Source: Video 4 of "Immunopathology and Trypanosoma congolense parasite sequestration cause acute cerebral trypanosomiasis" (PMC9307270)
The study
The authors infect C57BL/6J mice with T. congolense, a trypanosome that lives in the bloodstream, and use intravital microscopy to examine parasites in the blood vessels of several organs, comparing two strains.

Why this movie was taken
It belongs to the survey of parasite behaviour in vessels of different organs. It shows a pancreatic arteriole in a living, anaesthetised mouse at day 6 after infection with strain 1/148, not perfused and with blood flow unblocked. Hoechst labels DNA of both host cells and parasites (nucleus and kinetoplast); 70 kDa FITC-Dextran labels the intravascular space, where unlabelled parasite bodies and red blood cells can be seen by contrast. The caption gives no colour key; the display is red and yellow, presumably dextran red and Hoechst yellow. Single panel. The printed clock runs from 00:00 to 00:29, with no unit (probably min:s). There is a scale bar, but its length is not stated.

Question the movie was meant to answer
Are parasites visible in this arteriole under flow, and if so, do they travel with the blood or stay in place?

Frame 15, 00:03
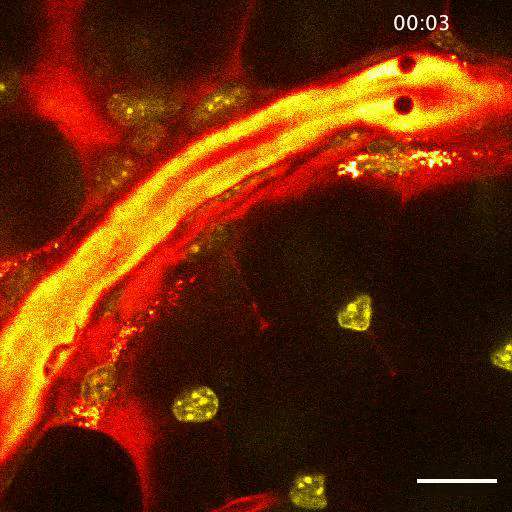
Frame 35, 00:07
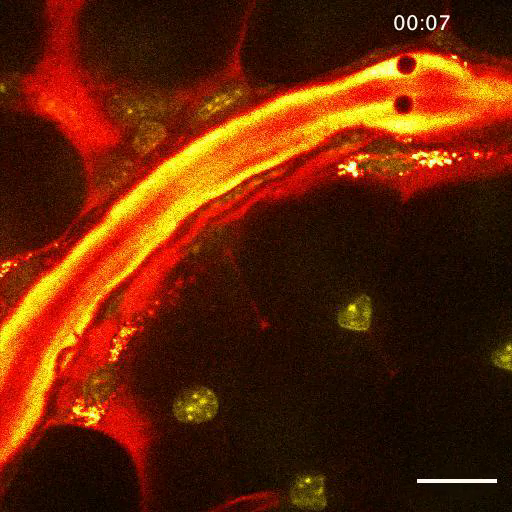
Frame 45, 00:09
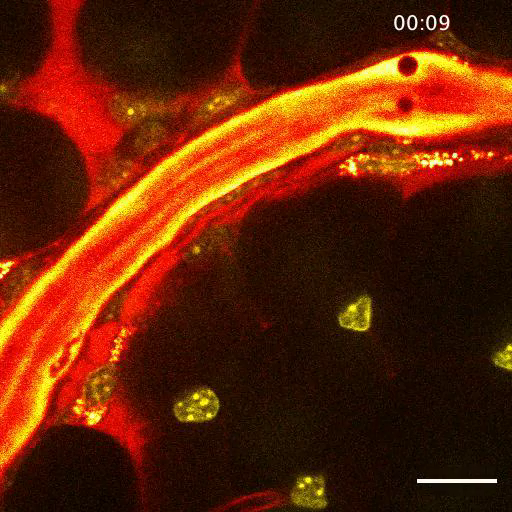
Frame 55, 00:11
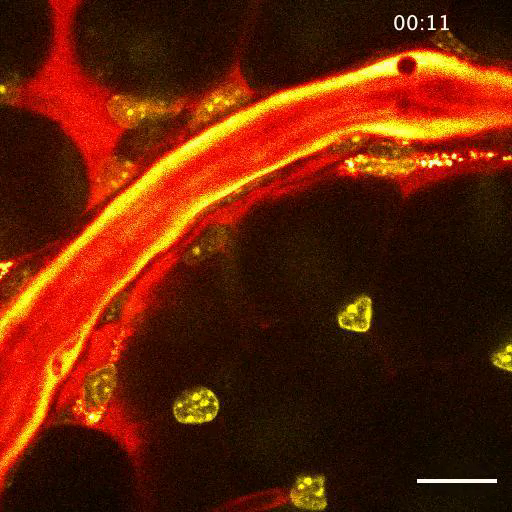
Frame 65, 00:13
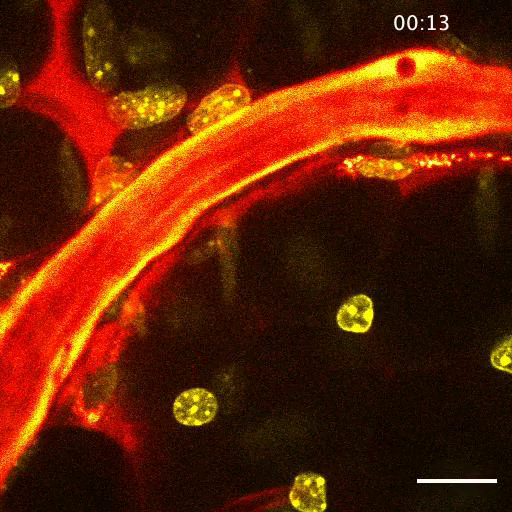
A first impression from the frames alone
A slender, bending, dextran-excluding body is held at the arteriolar wall under ongoing flow. Frames: one narrow body passes through a hook, small hook, S, long loop and slit at 00:03-00:13 and again at 00:24-00:29, always at the same stretch of wall while the lumen streaks are redrawn. At 00:03-00:07 and 00:24-00:29 the surrounding granules and the outer round body at the bend change much less than this body does. In some scans plasma lies between the body and the wall. Knowledge: T. congolense can attach to endothelium by its flagellum. Inference: a probable tethered, flexing parasite in an arteriole, where wall shear is usually high. The one-second scans cannot separate active beating from passive bending by flow, and small depth changes may add to the apparent reshaping.

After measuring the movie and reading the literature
A tethered, bending trypanosome on an arteriole wall
In one film, one parasite-like cell stays at one spot on the wall of a small pancreatic artery for about half a minute and changes shape from second to second while blood streams past; whether it beats actively or is bent by the flow cannot be told.

Untested first: this film has no endothelial label, depth stack, flow stop or fast sampling, and no uninfected vessel was filmed. A fold is therefore disfavoured but not formally excluded, and active beating cannot be judged.

Trypanosoma congolense is known for sticking to vessel walls. The first reader saw one slender dark body held and bending on the inner wall of a pancreatic arteriole. The file holds 30 real scans, about one per second, and the body is visible in 17 of them, always at the same place. Focus moves during the film and hides it in the other 13.

Its reshaping exceeds what focus and flow do to the wall. Among 15 consecutive scan pairs, the body window was less self-similar than all 15 control windows along both walls in 11; among the 8 pairs with closely matched focus, in 7, with a median of 0.80 against 0.97. The outer round body changed less in 14 of 15. Some results go the other way: one pair (6-7) shows a steady body, three more have one wall window that changed more, and the inner round body changed more than it in 5 of 15.

The first reader missed the DNA. In all 11 scans examined at the other focus, a compact Hoechst dot lies over the site and exceeds every one of ten lumen control windows. A larger dimmer disc accompanies it in 8 of 11, and the dot moves more than host nuclei do. The authors use a kinetoplast beside the nucleus to recognise parasites (Video 1). That dot and dark body are one cell is an inference: they are mostly seen in different planes, and the 4 faint dots inside the body are within lumen noise. That the anterior end is held is a weaker inference.

Of five other movies, Video 7 shows three slender bodies held and bending at a brain vessel wall, which the authors describe as attachment by the distal flagellum. Video 5 is only suggestive.

The core is already in the source paper. It offers Videos 4-6 as examples of sequestered parasites under unblocked flow and plots sequestration in pancreas and in brain vessels of all calibres. Flagellar adhesion is called well described elsewhere, binding under shear was later measured in engineered vessels, and fish trypanosomes anchor in veins by the opposite end. What is left is one flexing cell in one arteriole: real, probably a trypanosome, and expected.

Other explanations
1. Motionless endothelial fold resampled by focus drift (0.05). For: focus moves in this film and no stack excludes it. Against: the body window was lowest of 16 in 7 of 8 focus-matched pairs; loop, S and loop forms alternate in scans 25-29; the pair 28-29 has static NCC 0.99 and body 0.76.
2. Leukocyte or platelet extension (0.04). Against: thin body, and a compact DNA dot plus small disc much smaller than the leukocyte nuclei in Video 1.
3. Two adherent parasites, one seen by DNA and the other by its dark body (0.12, overlapping with the best explanation that a trypanosome is present). Not excluded.
4. Successive parasites visiting the same spot (0.03). Against: unbroken presence within scans 3-13 and 24-29, but continuity across scans 14-15 is not seen.
5. Display or splice artefact (<0.02). Repeated frames were removed first.

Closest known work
Nearest: PMC9307270 (opened, passages). Same strain, day and method; the movie is presented as sequestration and Video 7 shows the same behaviour by the distal flagellum in brain. New here: only that one cell in this pancreatic arteriole flexes in place, second by second.
PMC11865532 (opened, passages): T. congolense sequestration in perfused bovine 3D microvessels depends on wall shear, strain and cell type; flagellum-tip contact by electron microscopy; intravital data reused. Differs: no flexing cell in an arteriole in the passages read.
PMC6759355 (opened, passages): T. carassii in zebrafish anchors to the caudal vein for seconds under strong flow with flagellum and body free. Differs: posterior end held, another species, none seen in arteries.
PMC4752354 (opened, passages): calls flagellar adherence of T. congolense to endothelium well described (Hemphill and Ross 1995, not opened) and says it prefers low-flow vessels.

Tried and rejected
Correction: in checks the regions named disc1 and disc2 were misplaced (disc1 covers the inner round body, disc2 only wall), so the outer round body had not been measured; a check measures it. The ten-pair summary in a check also left out pair 6-7, the one that goes most against the claim; a check uses all 15 pairs and replaces it.
Phase correlation gave spurious drift, and the first nucleus and granule intensity boxes in a check were misplaced; neither is used. Ridge skeletons failed to isolate the body in several scans (they followed the wall in 8, 9, 11), so no length or curvature is claimed. In Video 7 the NCC measure separated bodies from static tissue only weakly (medians 0.96-0.99 vs 0.97-0.99; minima 0.77-0.92 vs 0.95-0.98), so that repeat rests on the images. The lumen peak search in a check had a poor mask; the control windows in a check replace it.

